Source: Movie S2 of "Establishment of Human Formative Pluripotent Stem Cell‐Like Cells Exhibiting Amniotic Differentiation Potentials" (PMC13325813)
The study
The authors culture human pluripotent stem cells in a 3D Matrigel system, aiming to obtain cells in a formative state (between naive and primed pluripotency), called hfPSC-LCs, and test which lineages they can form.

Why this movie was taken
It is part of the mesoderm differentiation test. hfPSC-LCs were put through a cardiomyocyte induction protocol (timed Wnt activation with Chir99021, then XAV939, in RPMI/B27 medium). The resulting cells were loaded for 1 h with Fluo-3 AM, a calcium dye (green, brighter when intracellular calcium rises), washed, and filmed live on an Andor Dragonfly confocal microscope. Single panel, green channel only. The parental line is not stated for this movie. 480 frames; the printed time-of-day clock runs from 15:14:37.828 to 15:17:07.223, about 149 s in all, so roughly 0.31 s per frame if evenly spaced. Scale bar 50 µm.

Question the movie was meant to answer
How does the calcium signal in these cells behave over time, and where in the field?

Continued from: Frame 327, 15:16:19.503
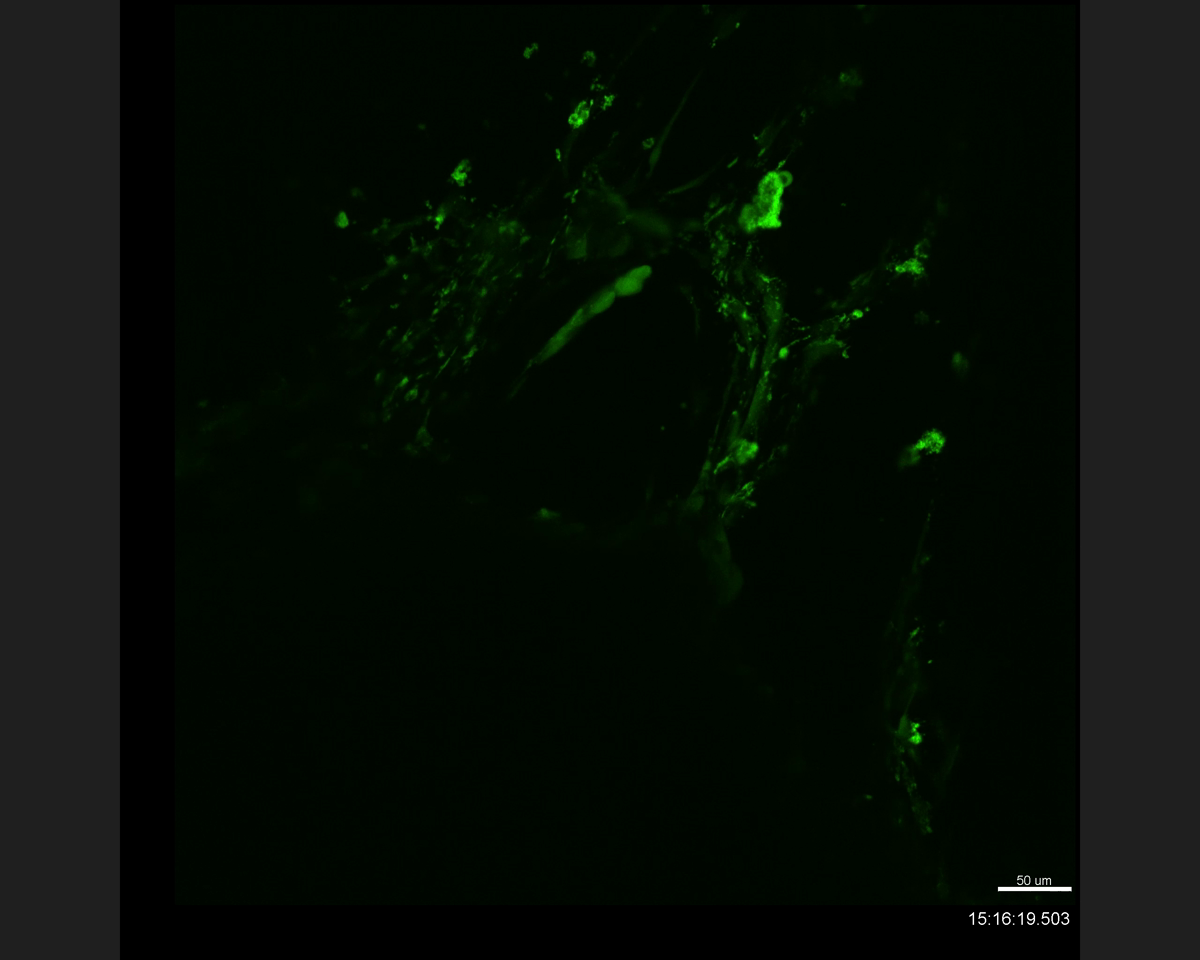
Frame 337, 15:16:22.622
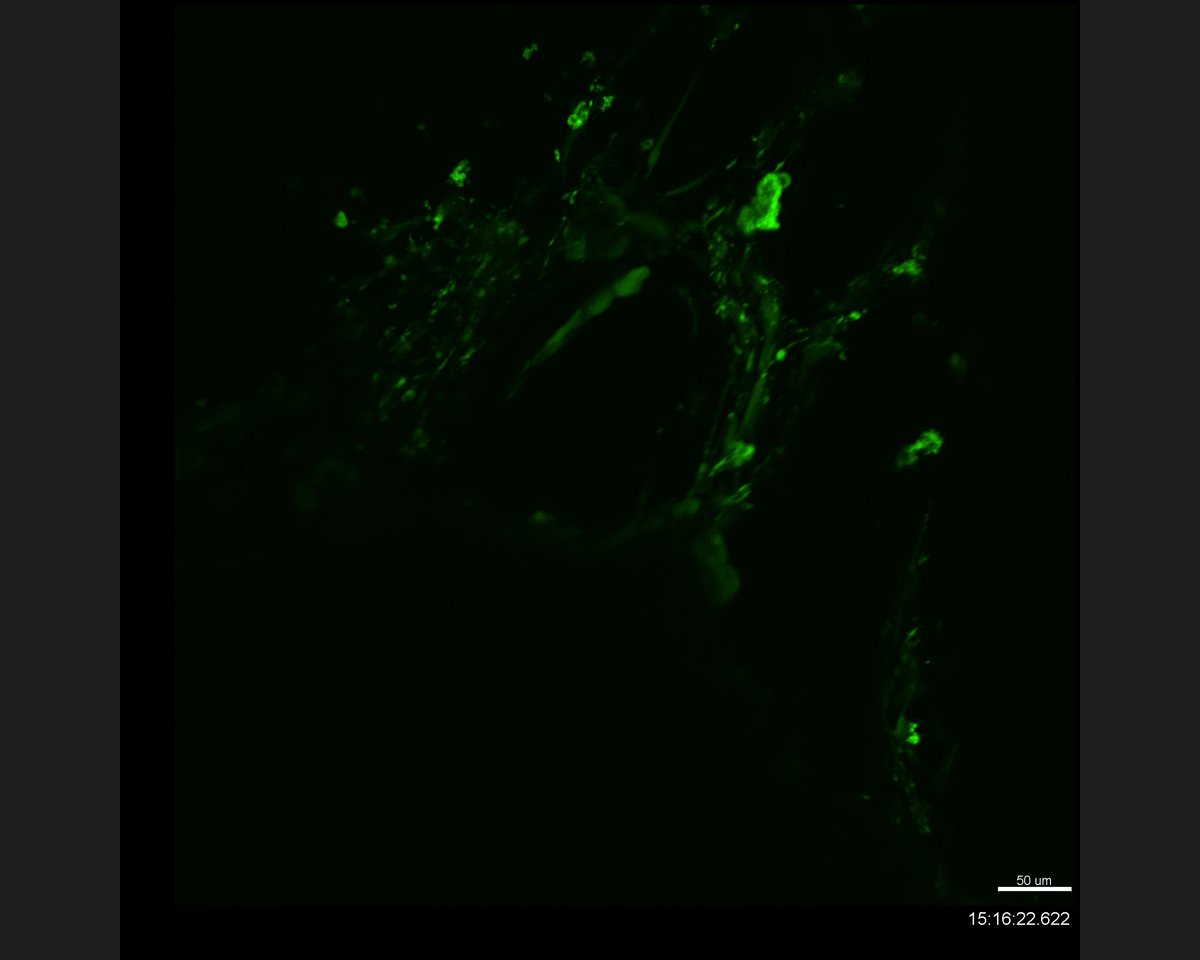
The arc and foot cells fire again at 15:16:22.622, 3.4 s after the previous beat, and stay low in between. Their intervals have lengthened beyond the 2.4 s typical of the first minute, and this transient is smaller than the last. An unstable immature pacemaker, or excitation that sometimes arrives late, could explain this.

The two rounded cells toward the left margin fill with them, as on every earlier beat. The arc's edge grain moves about 4 µm and the lower strand about 3 µm while the strand cells farthest away move less than 1 µm, consistent with a weaker contraction following a smaller calcium rise, although a short peak could partly fall between frames.

The slender structure peaks near 15:16:21.1 and again near 15:16:22.3, and is already declining when the arc fires. One of its beats thus falls wholly within the arc's silence, again arguing against reliable conduction between them. The left-margin cells peak near 15:16:20.8 and 22.3, on their steady 1.6 s rhythm.

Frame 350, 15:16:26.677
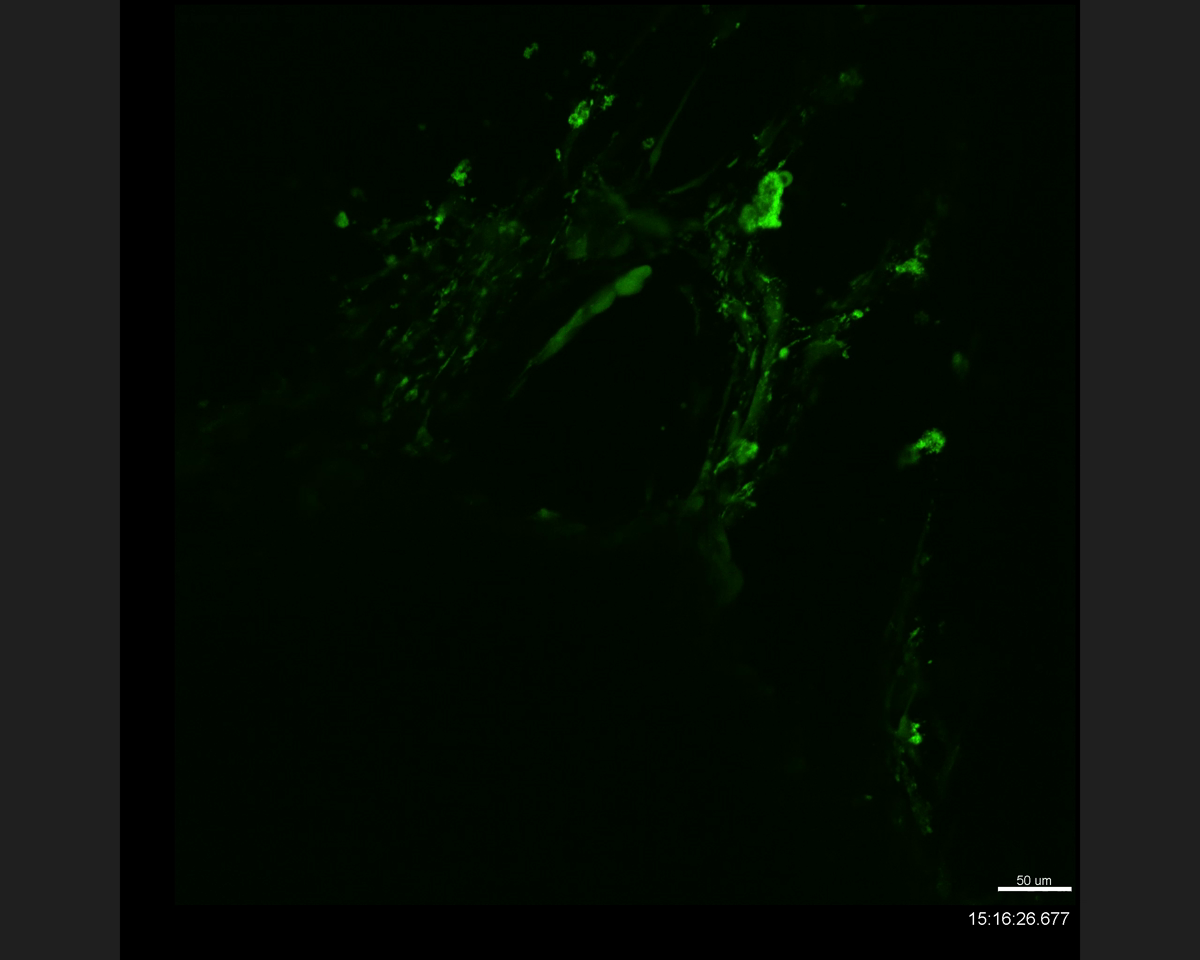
The arc and foot cells clear their 15:16:22.622 transient within about a second, stay low for nearly 3 s and fire again at 15:16:26.365, 3.7 s after the last beat. They fill within one 0.31 s interval, with the two rounded cells toward the left margin, and the arc's edge grain moves about 6 µm and the lower strand about 4 µm. By 15:16:26.677 the tissue is back at rest while the foot still holds a little extra calcium. Contraction thus ends slightly before calcium has fully cleared, an order also reported in other stem-cell-derived cardiomyocytes [PMC5754453], so this faint foot signal is the tail of a full beat.

The slender structure fires near 15:16:23.6, 24.8 and 26.4. The first two beats fall in the arc's pause and the third coincides with the arc's beat, as two unlinked rhythms will sometimes do. The left-margin cells fire near 15:16:23.9 and 25.4. The rounded pair is quiet, again arguing against tight coupling with its neighbour.

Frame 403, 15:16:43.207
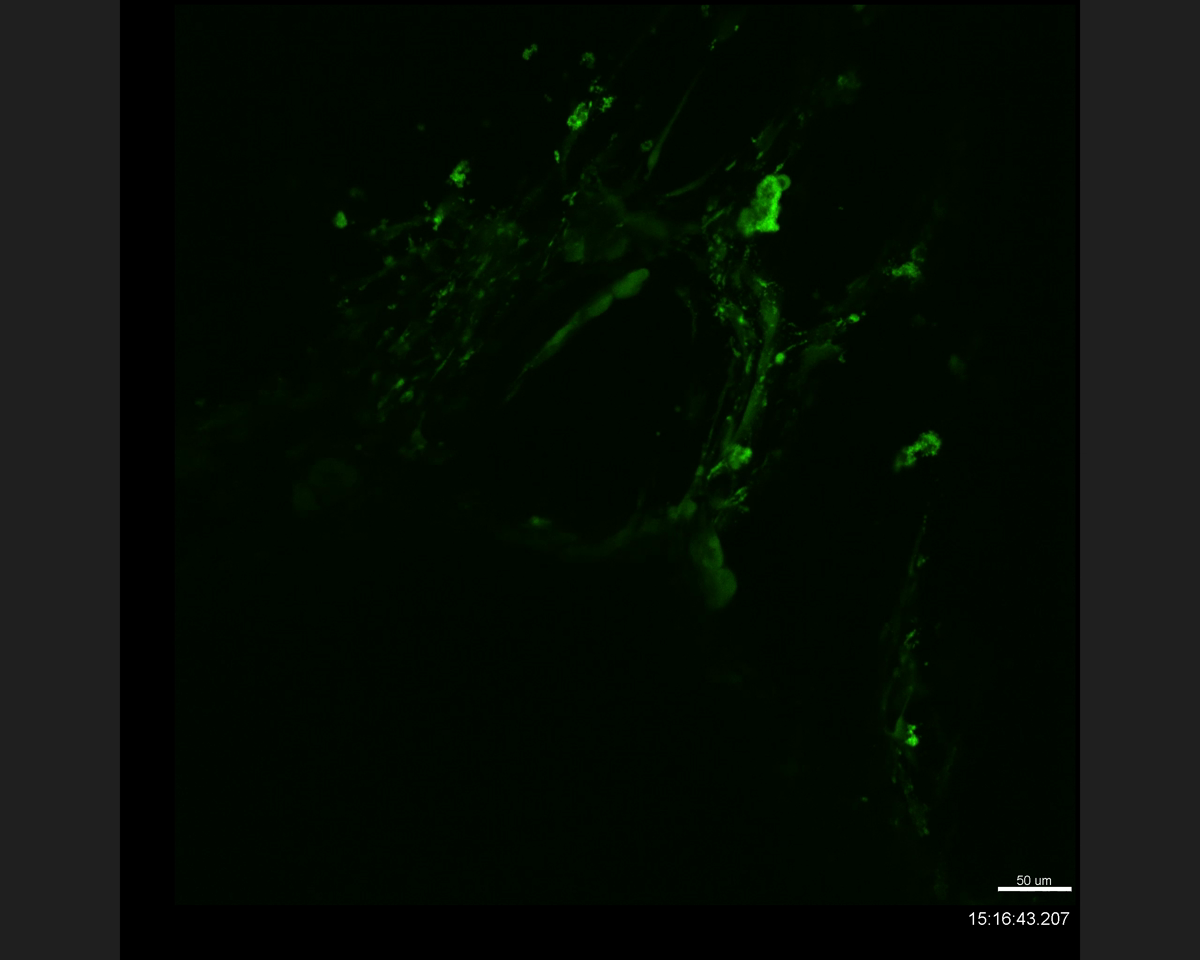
The arc and foot cells are still beating about two minutes into the recording. They fire seven times, near 15:16:29.5, 31.4, 33.5, 37.0, 38.8, 40.7 and 43.2, at intervals of 1.9–3.4 s, and the two rounded cells toward the left margin join each time. The rhythm is clearly less even than at the start.

Their flashes have become dimmer than in the first minute, but the strongest still pull the arc's edge grain about 8 µm, as at 15:16:43.207. Since force has not fallen, dye bleaching or loss probably explains most of the dimming, rather than weaker calcium release. The non-flashing strand grains have faded too, which fits. Calcium returns to a low level after every beat, so there is no sign of overload.

The slender structure fires about every 1.4 s, including a pair of releases about 0.6 s apart near 15:16:29.5 and 30.1, perhaps a premature beat. It is high with the arc at 15:16:29.484, high without it at 15:16:37.593 and low as the arc fires at 15:16:43.207, so separate pacemakers or conduction block still fit.

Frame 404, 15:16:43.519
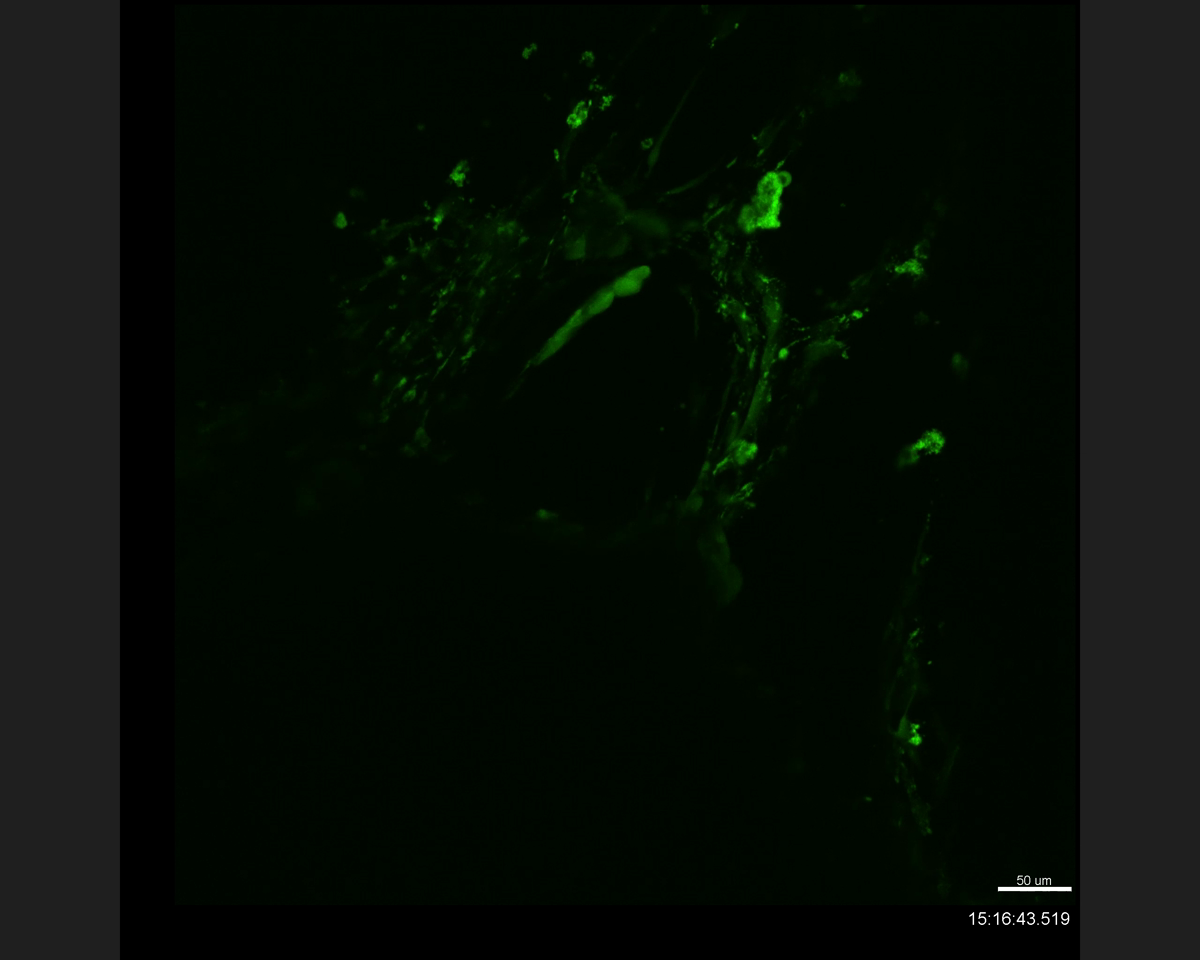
The arc and foot cells clear most of their calcium within 0.31 s: the arc fades to near darkness, the foot keeps a dim outline, and the two rounded cells toward the left margin almost vanish. Their shared fall, like their shared rises, favours one excitation reaching all of them. SERCA and the sodium-calcium exchanger probably drive this clearance; the foot also keeps a higher signal between beats, so it may simply hold more dye.

The arc's edge grain moves back about 7 µm of the roughly 8 µm it was displaced, and the lower strand about 5 µm, almost to rest, while about a fifth of the foot's calcium rise remains. Relaxation is thus nearly complete slightly ahead of calcium clearance, which motion through focus would not easily produce.

The slender structure does the opposite, brightening along most of its length with little displacement, so a calcium release is more likely than refocusing. Late conduction from the arc could explain this single offset, but the slender structure beats more often than the arc, which favours a separate pacemaker. The rounded pair beside it changes little.

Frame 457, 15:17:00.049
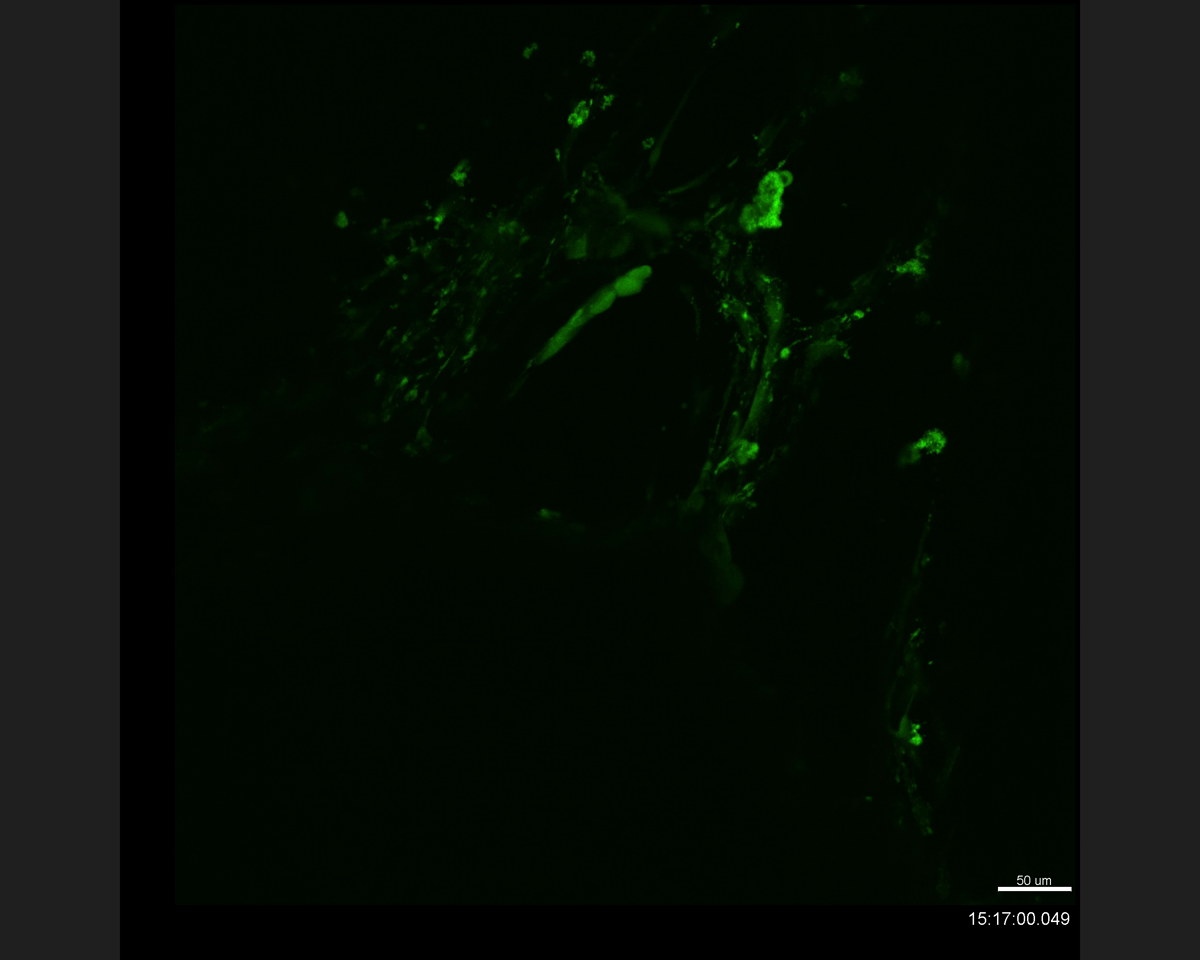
The arc and foot cells now show their most irregular beating. After the 15:16:43 transient they pause 3.7 s, fire near 15:16:47.0, 50.1, 51.6 and 53.5, pause another 3.7 s and fire near 15:16:57.2, so intervals range from 1.6 to 3.7 s. The first four beats are weak: calcium rises less and the arc's edge grain moves only 2–3 µm, against about 6 µm on the last. Incomplete store refilling, or excitation that reaches fewer cells, could link small transients to weak contraction. The rounded cells toward the left margin rise with each beat, so the group still shares excitation. By 15:17:00.049 calcium is low and the tissue relaxed.

The slender structure also becomes less even, with beats 1.25–2.5 s apart, and its low points are clearly higher than in the first minute. Slower clearance, a rising resting calcium or extra dye entering the cytosol could each do this. The left-margin cells keep their steady beat of about 1.5 s, so whatever disturbs the other rhythms does not affect every group alike.

The strand grains and clumps, though fainter than at the start, do not flash with the beats.

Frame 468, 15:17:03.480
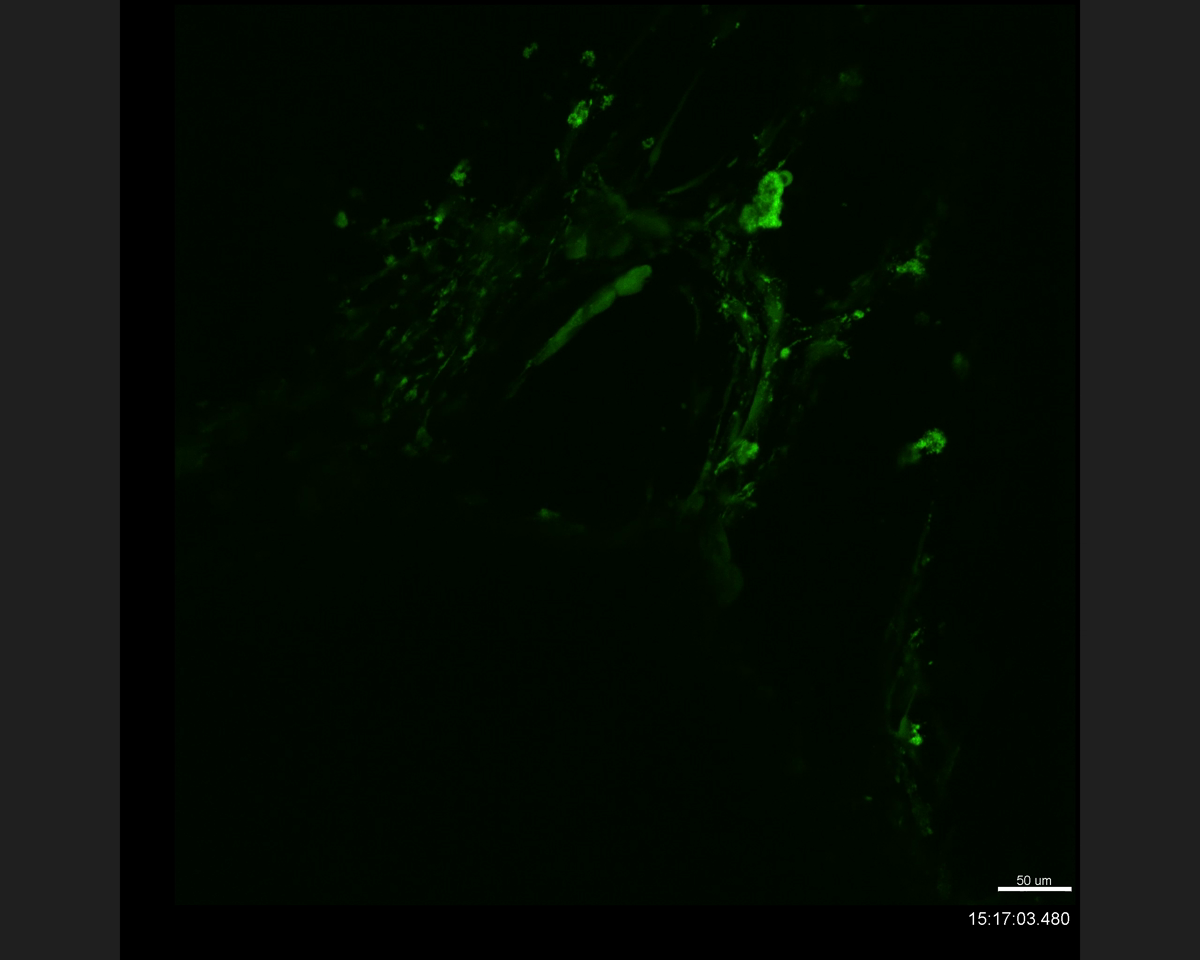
The arc and foot cells fire again at 15:17:00.361, 3.1 s after their last beat. They fill within one 0.31 s interval, the two rounded cells toward the left margin fill with them, and the arc's edge grain is pulled about 8 µm, as far as on the strongest early beats, so contraction has not run down. By 15:17:00.673 most of the calcium has cleared and the tissue has returned, as expected when SERCA and the sodium-calcium exchanger lower calcium and the myofilaments relax. The group then stays low to 15:17:03.480.

The slender structure peaks at 15:17:00.049, one frame before the arc, fades as the arc fires, and peaks again near 15:17:01.3 with the arc silent. It then stays low for about 2 s, longer than its usual gap, so its own rhythm is now uneven as well. The left-margin cells fire near 15:17:00.7, 01.9 and 03.5. Their rhythm, about 1.25–1.6 s, continues unaffected by either pause, again favouring separate pacemakers.

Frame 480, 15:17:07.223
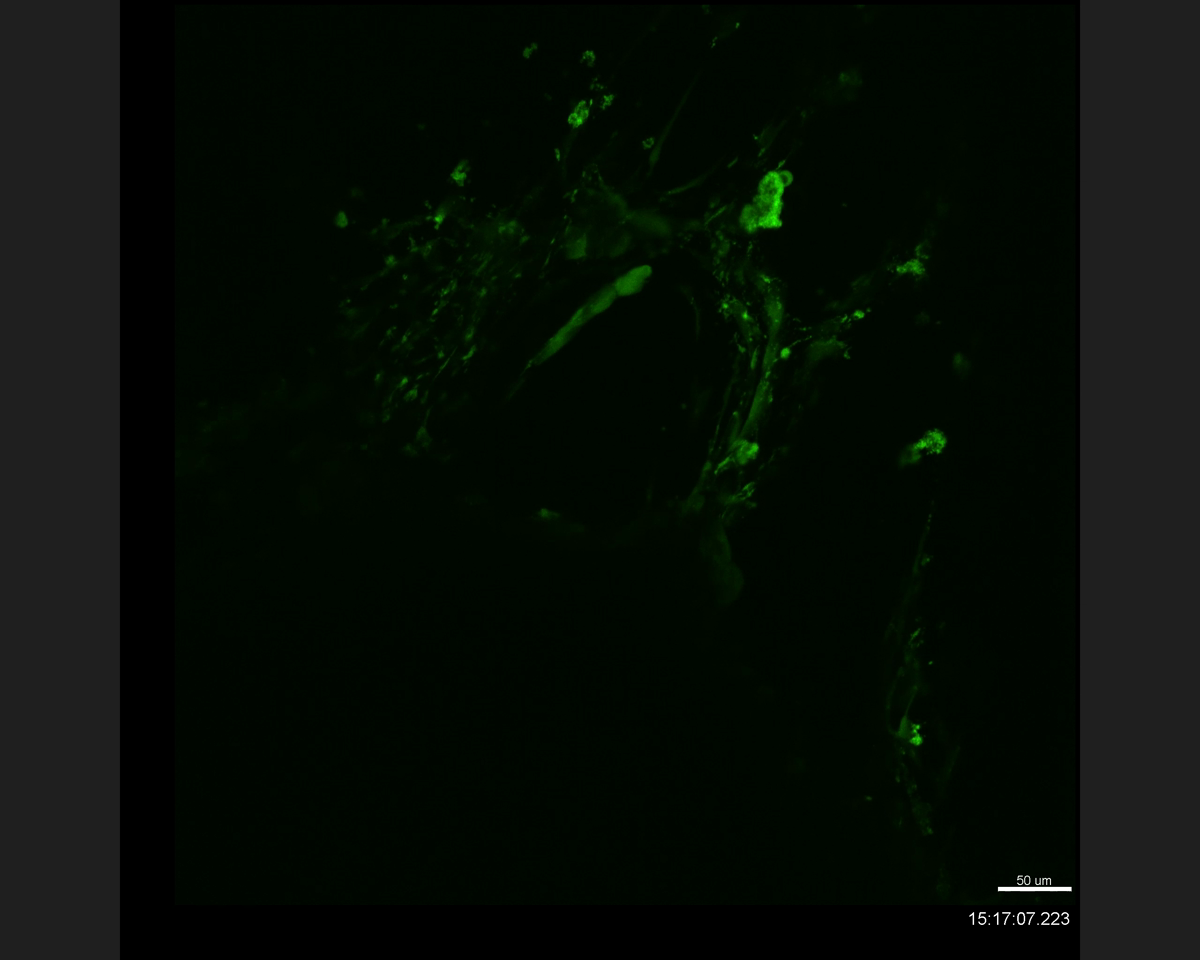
The arc and foot cells go on beating to the end of the recording. They fire at 15:17:03.792 and again at 15:17:05.663, only 1.9 s apart after a gap of 3.4 s, and pull the arc's edge grain about 8 and 6 µm. Calcium clears and the tissue relaxes after each, and both groups are low in the last frame. An unstable immature pacemaker or intermittent conduction could make their rhythm this uneven. The two rounded cells toward the left margin still fire with them.

The slender structure makes only a partial rise at 15:17:03.8, with the arc's beat, where tissue shift may contribute. It then fires fully near 15:17:05.4 and 06.9. The left-margin cells fire near 15:17:05.0 and 06.6. The rounded pair remains quiet, and the grains and clumps do not flash.

Overall, a minority of cells produce repeated calcium transients in several local groups, each with its own rhythm and no field-wide beat. In the arc region calcium is followed by contraction. That fits immature, patchily coupled cardiomyocytes, although calcium and movement alone do not prove cardiac identity.

